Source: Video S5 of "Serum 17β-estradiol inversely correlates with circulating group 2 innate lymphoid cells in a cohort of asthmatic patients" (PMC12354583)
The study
The authors compare control (CTL) HL60 cells with plcg2 knockdown (plcg2kd) cells, stimulating them with the chemoattractant fMLP and filming fluorescent reporters of signalling, actin and migration.

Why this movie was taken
It follows the protein CAPRI, tagged with GFP (green), during stimulation. Top row: CTL cell; bottom row: plcg2kd cell. Top panels, left to right: green, red, transmitted light, merge. Bottom panels: green, transmitted light, red, merge. The red dye Alexa 594 was mixed with the fMLP to show when the stimulus arrives; it does not label a cell structure. fMLP was added at the beginning, at 0.1 nM according to the legend (a companion movie uses 10 nM; the numbering of the legends is partly inconsistent, so the dose is not certain). The printed clock runs from 0 to 1 min over 31 frames, about 2 s apart. The bars are labelled 10 µm, although the legend says 5 µm.

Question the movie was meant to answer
Where is CAPRI-GFP in the cell before and after fMLP arrives, does this change over time, and do control and knockdown cells differ?

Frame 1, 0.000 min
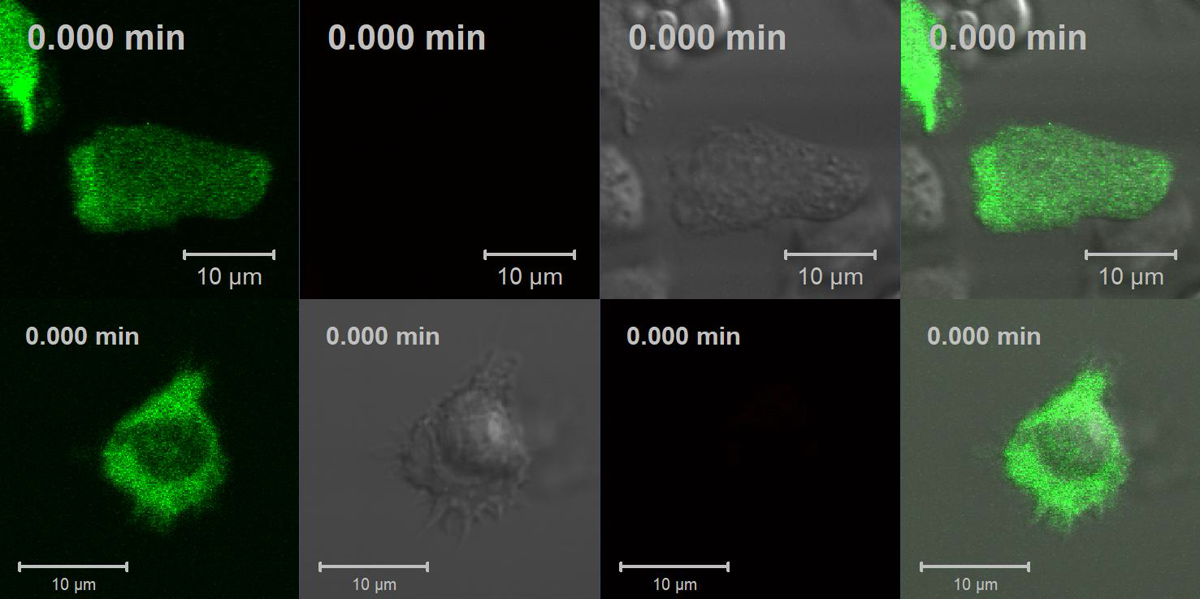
These HL60 cells sense fMLP through a Gi-coupled receptor, which in neutrophils activates Ras, PI3K and actin assembly while phospholipase C makes IP3 and releases stored Ca2+. CAPRI (RASA4) is a Ras GTPase-activating protein. In other work, its C2 domains carry it to the plasma membrane when Ca2+ rises, its PH domain strengthens that binding, and there it turns Ras off so the cell adapts (PMC9630474). PLCγ2, the plcg2 product, is one possible source of that Ca2+ signal, so the experiment asks whether CAPRI still reaches the membrane when PLCγ2 is depleted.

Both cells are still at baseline, since the Alexa 594 that travels with fMLP is essentially absent. The control cell is already polarised: it is elongated and holds CAPRI-GFP throughout its cytoplasm, with a band at its broad end about twice as strong as mid-cell. Since CAPRI is known to sit at the front of migrating HL60 cells and partly on the membrane even at rest (PMC9630474), this band may be a true front pool, though thicker or organelle-free cytoplasm could also produce it. The knockdown cell carries spiky protrusions and keeps CAPRI in the cytoplasm around a dimmer round area, probably the nucleus. Neither cell shows a thin, continuous membrane rim, so most of the visible pool is cytosolic. The two differ in shape before stimulation, but one cell of each kind cannot tie this to the knockdown. Reporter level also varies, as the much brighter control neighbour shows, so distribution within each cell is the useful readout.

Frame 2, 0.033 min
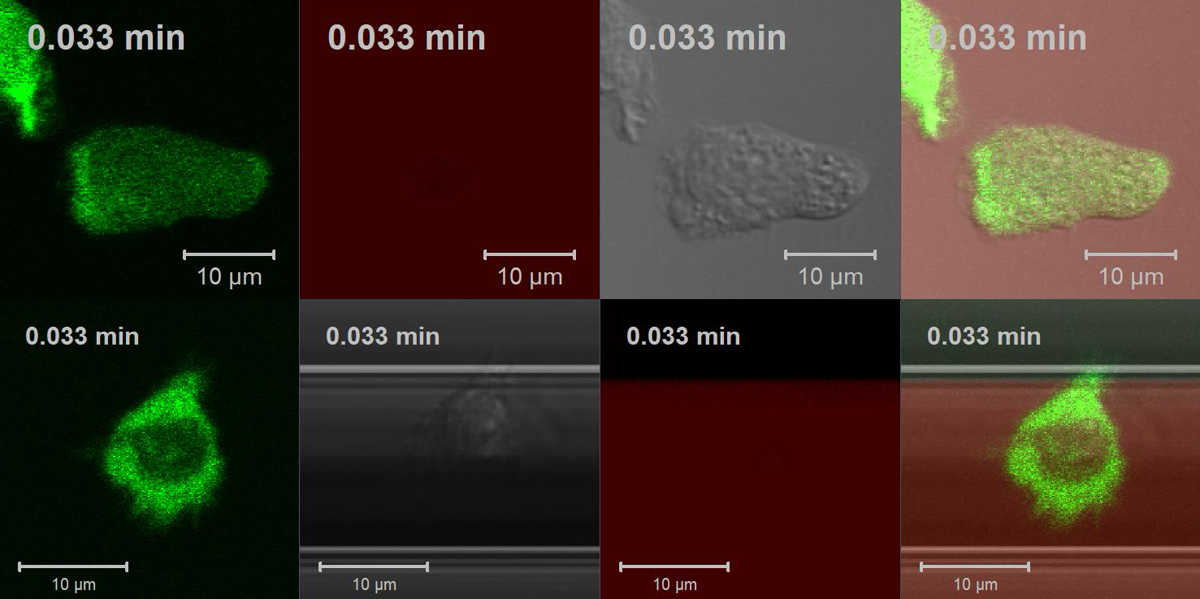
Both cells have just met the stimulus, but CAPRI has not visibly moved. Alexa 594, the tracer for fMLP, now fills the control field evenly. In the knockdown field it switches on partway down the scan, so fMLP reached that cell while this frame was being recorded, and its exposure is probably slightly shorter than the control's.

In the control cell, CAPRI-GFP remains throughout the cytoplasm, still strongest at the broad end as it was before fMLP. In the knockdown cell it still surrounds the dimmer, probably nuclear, area. Neither cell has gained a continuous membrane rim or clearly changed shape; the altered transmitted-light view of both reflects the addition's optical disturbance.

Receptors and Gi have probably begun to engage, but in neutrophils phospholipase C, IP3 and Ca2+ release typically need seconds, longer at low doses, before CAPRI can bind membrane. This shared lack of response therefore says nothing yet about PLCγ2.

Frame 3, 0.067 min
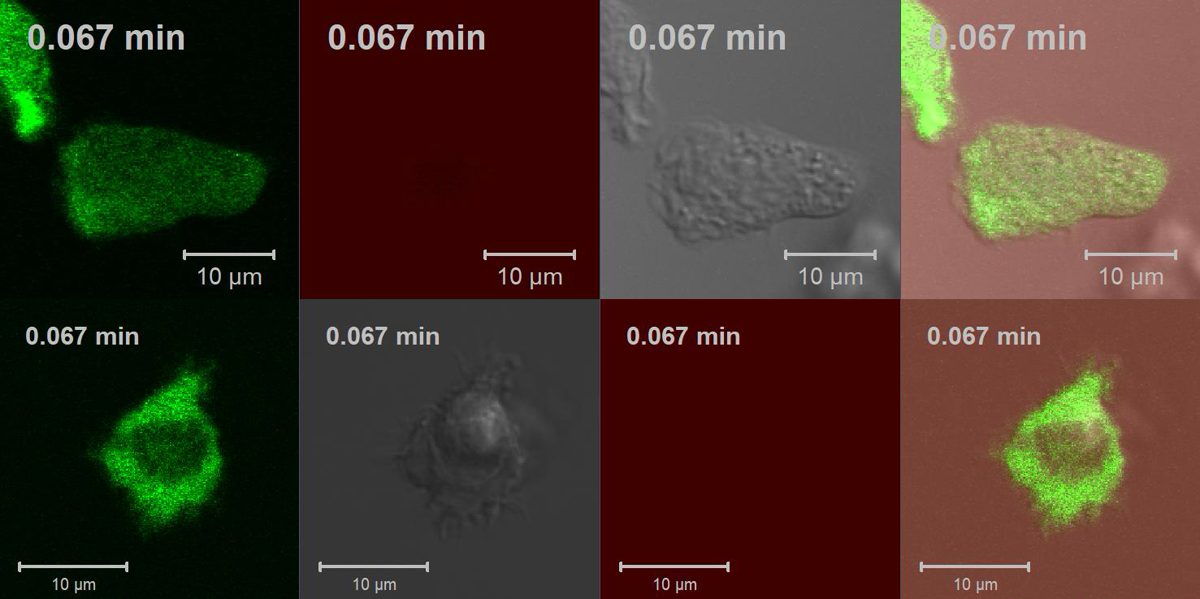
About two seconds after fMLP arrived, CAPRI is still mainly cytosolic in both cells, and only the control cell shows a hint of change. Its broad end reaches slightly further out, with a softer edge, and the CAPRI-GFP band there is fainter and less sharply set off from the rest of the cytoplasm. The band may be thinning as a ruffle flattens or spreads, which would favour the local-thickness explanation for the earlier enrichment. A small focus shift from the addition could look the same, so one frame cannot establish a response. CAPRI has not gathered into a membrane rim.

The knockdown cell, now evenly surrounded by the tracer, keeps its spiky outline and its CAPRI around the probable nucleus. Both cells are now exposed to fMLP, but any Ca2+ rise is unmeasured here and may still be building, so a PLCγ2-dependent difference in CAPRI recruitment cannot yet be judged.

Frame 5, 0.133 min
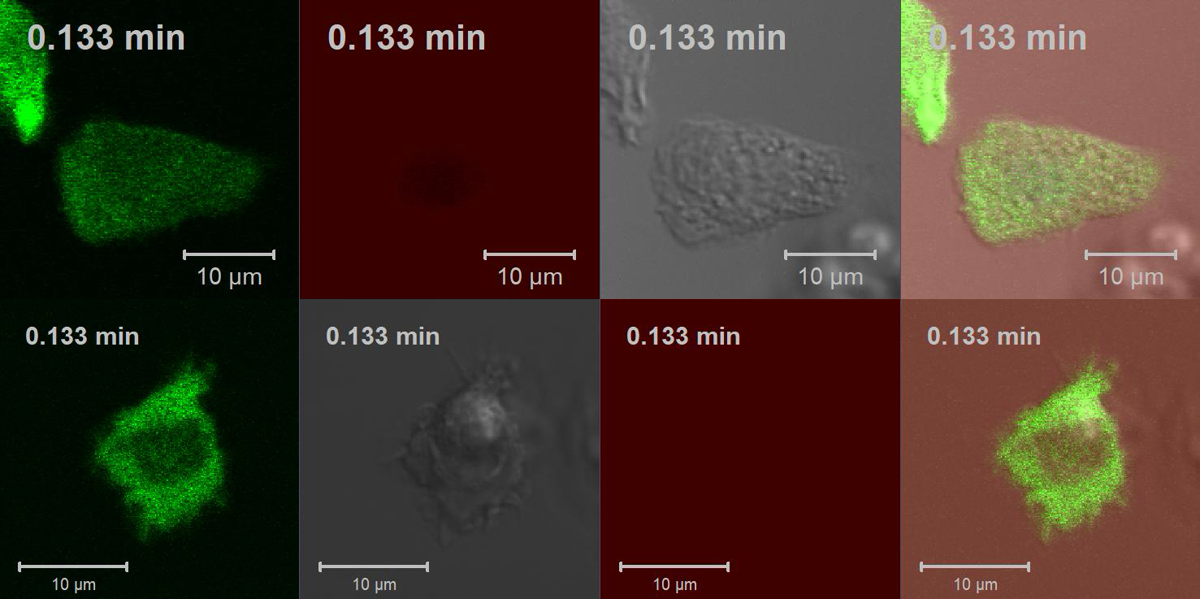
About six seconds after fMLP arrived, both cells are spreading, but neither has recruited CAPRI into a clear membrane rim. The control cell's broad end has widened from about 12 to 14 µm since before the stimulus, and the footprint of the knockdown cell has grown by roughly a tenth. Early spreading fits a burst of actin assembly after receptor activation, though a change in the optical section could add to it.

In the control cell, the enriched band at the broad end has faded stepwise, leaving CAPRI-GFP more even through the cytoplasm, while the narrow end has become dimmer and more tapered. The cell also excludes the extracellular tracer from a growing central patch, so more of its body fills the optical section. Either a flattening front or a rising focal plane could weaken the band, so its loss is not evidence that CAPRI left the membrane.

The knockdown cell has filled out beside its former side spike, with CAPRI-containing cytoplasm following the new outline. PLCγ2 depletion has therefore not visibly frozen the cell, though the change could also be spontaneous. Ca2+-driven CAPRI recruitment remains undetected in both.

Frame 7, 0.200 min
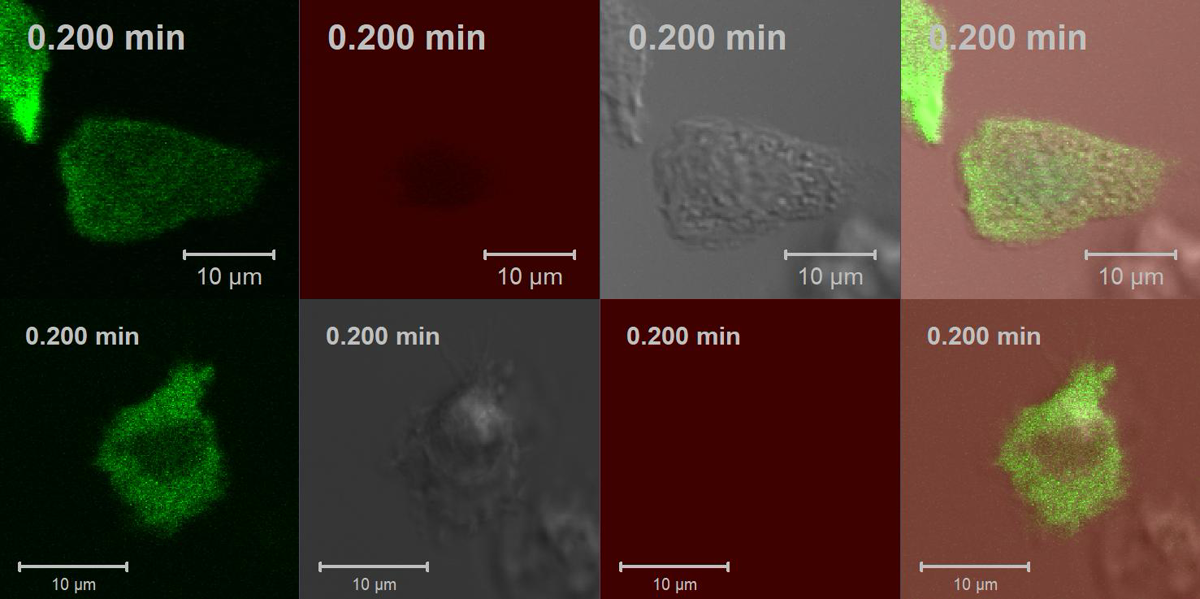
About ten seconds after fMLP arrived, the control cell has more CAPRI at the margin of its broad end. CAPRI-GFP in the outer micrometre of the front is now about 1.2 times the level a few micrometres inside, up from about 0.9 four seconds ago, and weaker patches run along the upper flank. Where the earlier enrichment was a wide band, this one hugs the edge, as expected if CAPRI's C2 domains begin to bind the plasma membrane with Ca2+. The enrichment remains patchy, and most CAPRI stays in the cytoplasm. It appeared largely in one two-second step as the cell edge sharpened and the tracer-excluding patch widened, so a focus shift that brought a dimmer interior into view could account for part of it.

The knockdown cell keeps CAPRI diffuse around the probable nucleus, with no matching gain at its edge. Its lower outline has become rounder as gaps between protrusions filled in, and its upper protrusion is broader, so it is still remodelling its cortex, probably through actin. Its cytoplasmic signal drops abruptly as its transmitted-light detail blurs, so defocus explains the dimming better than translocation. The cells now differ at the margin, but one pair of cells cannot assign that to PLCγ2.

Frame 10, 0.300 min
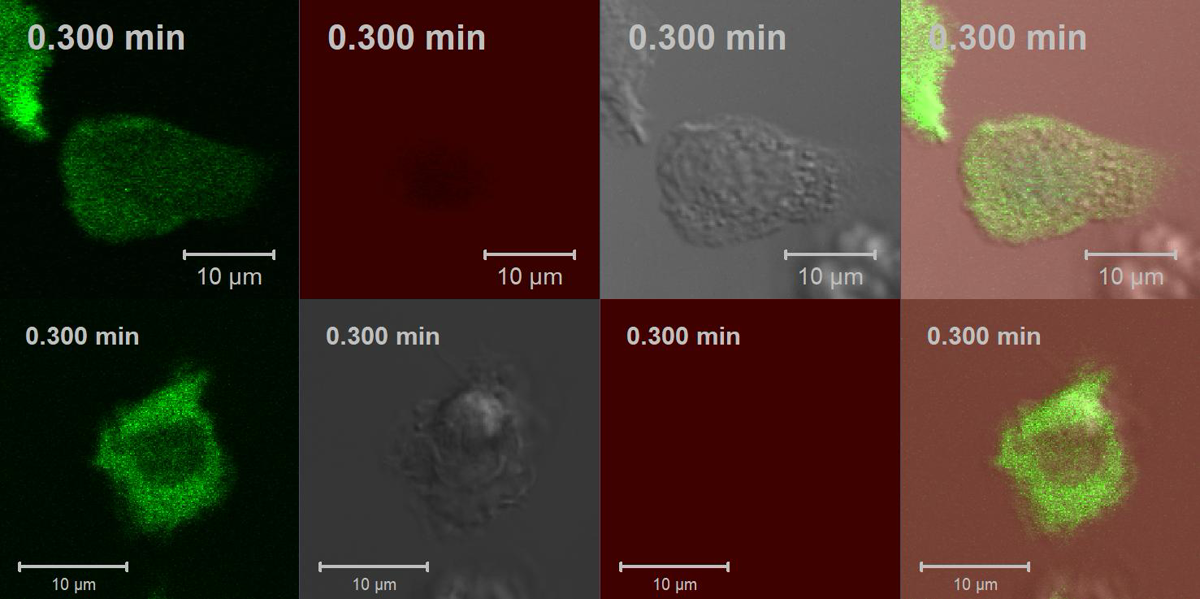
About 16 seconds after fMLP arrived, the control cell's marginal CAPRI is fading along the front but has gathered along one shoulder. In the outer micrometre of the broad front, CAPRI-GFP has fallen from about 1.2 to 1.1 times the interior. Over the same seconds a narrow strip at the upper shoulder has risen to about 1.5 times the mid-cell level, against less than 0.8 there before fMLP. A brief rise and partial decline would suit transient Ca2+-dependent binding, but the strip could also be organelle-free cytoplasm at a cortical site where actin is assembling. The ragged broad end has become smoother and rounder while the narrow end dims and draws in at its flanks, probably as actomyosin reorganises the cortex. The tracer-excluding patch has stopped widening and blurred, so focus may still contribute.

The knockdown cell holds CAPRI in a broad cytoplasmic ring that is brighter again around a larger, clearer probable nucleus. The ring spans the cytoplasm and its edge is not enriched, so this is not membrane recruitment. Its transmitted-light detail sharpened as well, so the earlier abrupt dimming was mostly defocus, although the signal stays below its starting level, as slow bleaching would produce. A PLCγ2-dependent difference remains unproven.

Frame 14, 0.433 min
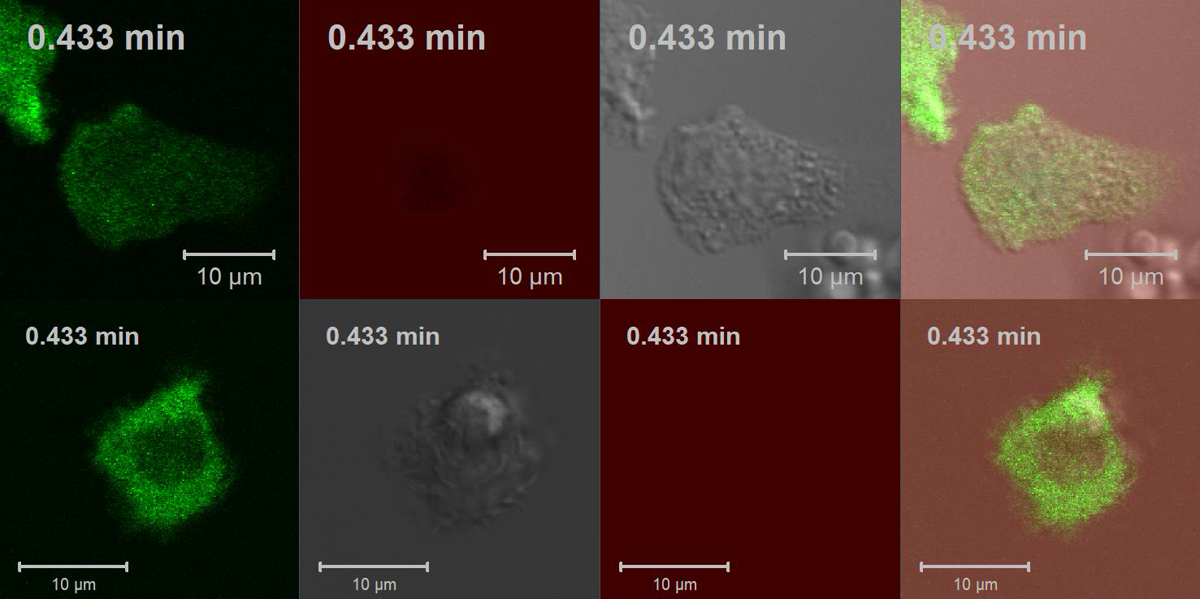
About 24 seconds after fMLP arrived, the control cell is pushing out a small protrusion at the shoulder where CAPRI had gathered. CAPRI-GFP at that margin peaked at about 1.7 times the mid-cell level a few seconds ago, just before the edge there rose about a micrometre, and the opposite shoulder has become more angular. The bulge is probably an actin-driven ruffle or early pseudopod, although a pressure-driven bleb could look similar, and fMLP need not be its cause. CAPRI in the bulge is still about 1.3 times mid-cell, and clearly above the cytoplasm just beneath it. In other work CAPRI colocalises with F-actin at the leading edge of migrating cells (PMC9630474), so local recruitment is plausible. The signal fills the bulge rather than outlining it, however, and cytoplasm free of granules would also look brighter than the granule-filled body. The steady overall dimming fits bleaching and says nothing about recruitment.

The knockdown cell still has its cytoplasmic CAPRI ring and upper protrusion; only its side spike has become blunter. Its edge shows no comparable enrichment and it raises no such bulge, but one cell cannot tie that to PLCγ2 loss.

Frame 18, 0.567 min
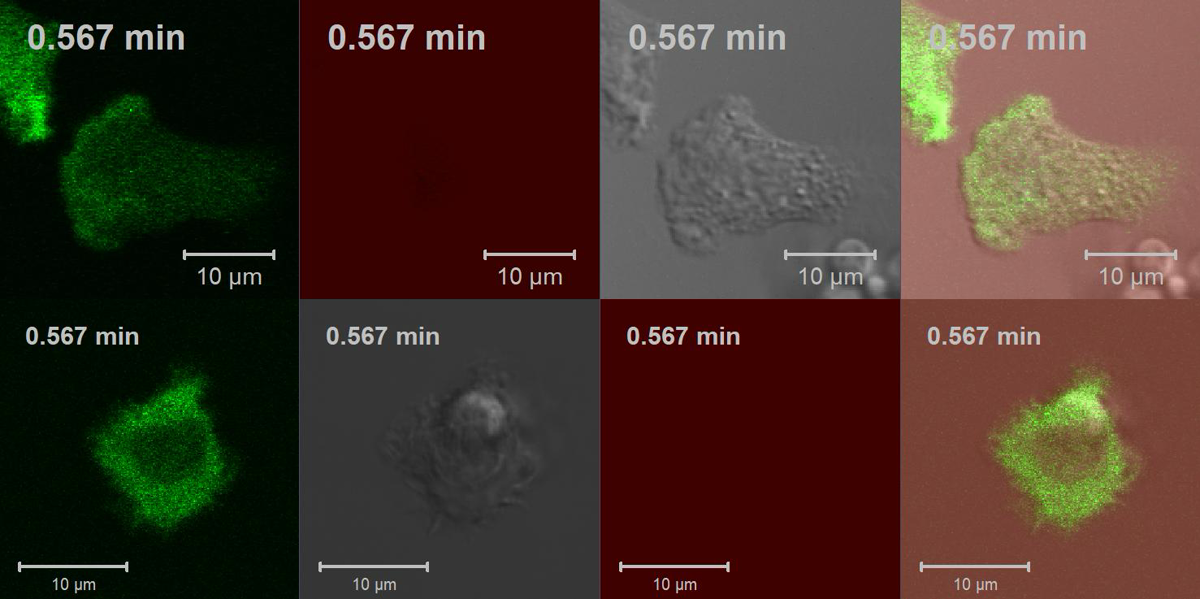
About 32 seconds after fMLP arrived, the control cell is organising a broad, ruffling front edged with CAPRI. Over eight seconds its shoulder bulge widens steadily into a lobe, a second lobe folds out at the opposite corner, and the flanks behind them become more concave. This sustained, textured expansion favours actin-driven ruffling over the bleb I also considered, with myosin probably tightening the sides.

CAPRI-GFP now runs along the upper lobe and adjoining front as a band only one to two micrometres deep, reaching about twice the mid-cell level; toward the lower corner it is broader and patchier. The tracer-excluding patch has meanwhile almost vanished, so the body is flattening or the optical section cuts lower. That could strengthen the band, but CAPRI also concentrated at the margin at 0.200 min, when the patch was wide, so focus alone does not track the pattern. CAPRI may be binding folded ruffle membrane, where Ras and PI3K are often active in neutrophils, or filling organelle-free ruffles; without a membrane or volume marker the two look alike.

The knockdown cell keeps its cytoplasmic CAPRI ring, with only small changes in its upper protrusion and fringe. It builds no comparable front, but one cell cannot tie that to PLCγ2 loss.

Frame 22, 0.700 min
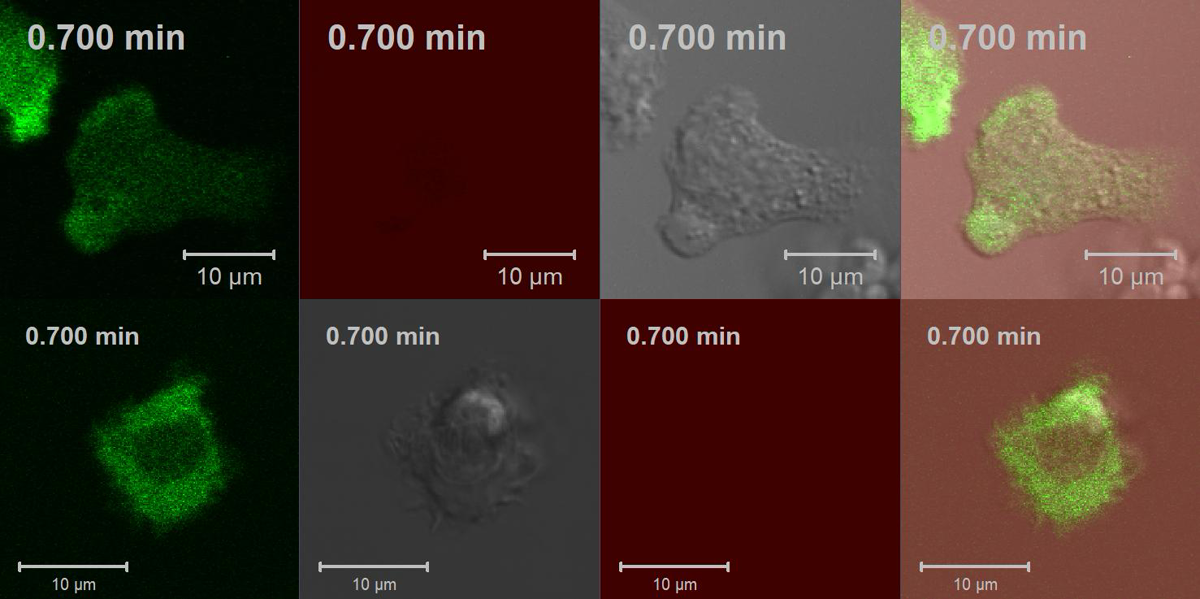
About 40 seconds after fMLP arrived, the control cell is splitting its broad front into two competing protrusions. Over the last six seconds its lower corner brightens and then swells into a smooth, rounded knob, while the margin between the two lobes draws inward. Actin assembly has probably become concentrated in the lobes as actomyosin pulls back the edge between them. The knob's smoothness reopens the bleb explanation for this lobe, although a thick pseudopod fits too.

CAPRI-GFP is strongest in the knob but fills it rather than outlining it. The knob also faintly excludes the tracer, so more cytoplasm in the optical section probably explains the gain better than Ca2+-driven membrane binding. The small CAPRI-poor spot behind it may be a vesicle or other organelle.

The knockdown cell keeps its outline and cytoplasmic CAPRI ring essentially unchanged. The cells now differ clearly in remodelling, but not in demonstrable CAPRI recruitment.

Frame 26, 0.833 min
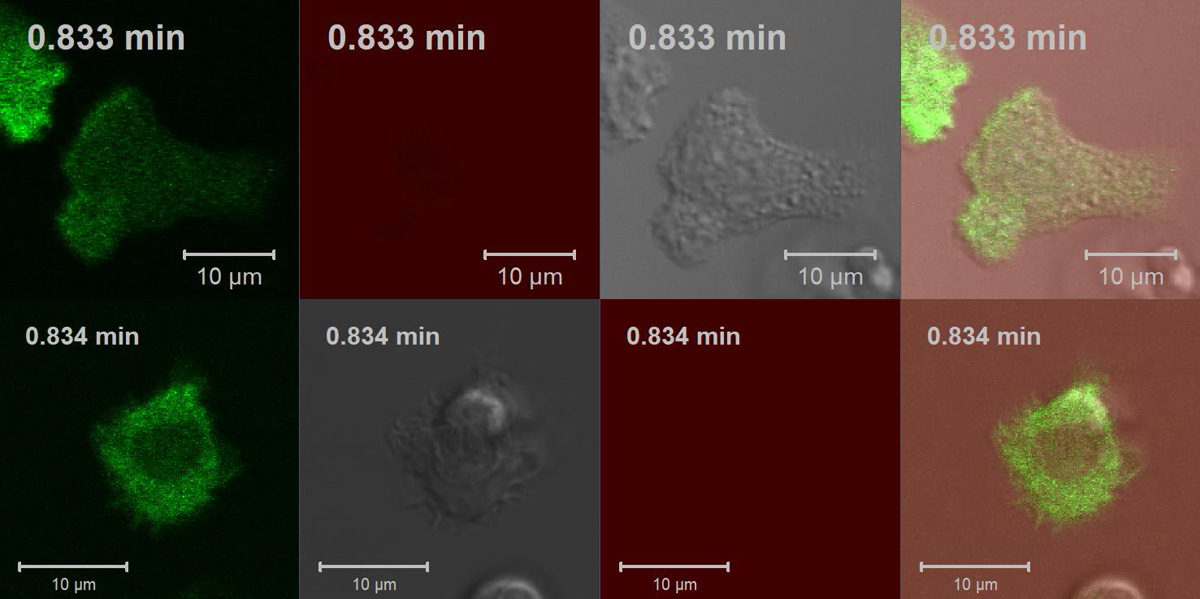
About 48 seconds after fMLP arrived, the control cell keeps building its lower lobe while its upper lobe narrows, so its protrusive activity is probably shifting between competing sites. The lower knob widens and reaches about a micrometre further over eight seconds. The notch between the lobes was deepest about four seconds ago and is now tighter and slightly shallower. The knob's surface has become rough and textured, which favours an actin-rich pseudopod over the bleb I reconsidered last time. The CAPRI-poor spot fades, as expected if an organelle moved or left the optical section.

CAPRI-GFP still fills the knob, now more evenly, but along the front of the upper lobe the wide band has sharpened into a narrow line about 1.7 times the mid-cell level, up from about 1.4 eight seconds ago. This is closer to a membrane pattern than the filled knob, though it covers only part of the edge. The tracer is again excluded from the body and knob, so thickness or focus could still sharpen that edge.

The knockdown cell retains its cytoplasmic CAPRI ring and most of its outline, but a thin, faint flap now projects from the side opposite its former spike, so its cortex is still active. Its edge shows no CAPRI line, and a PLCγ2-dependent difference in recruitment remains unproven.

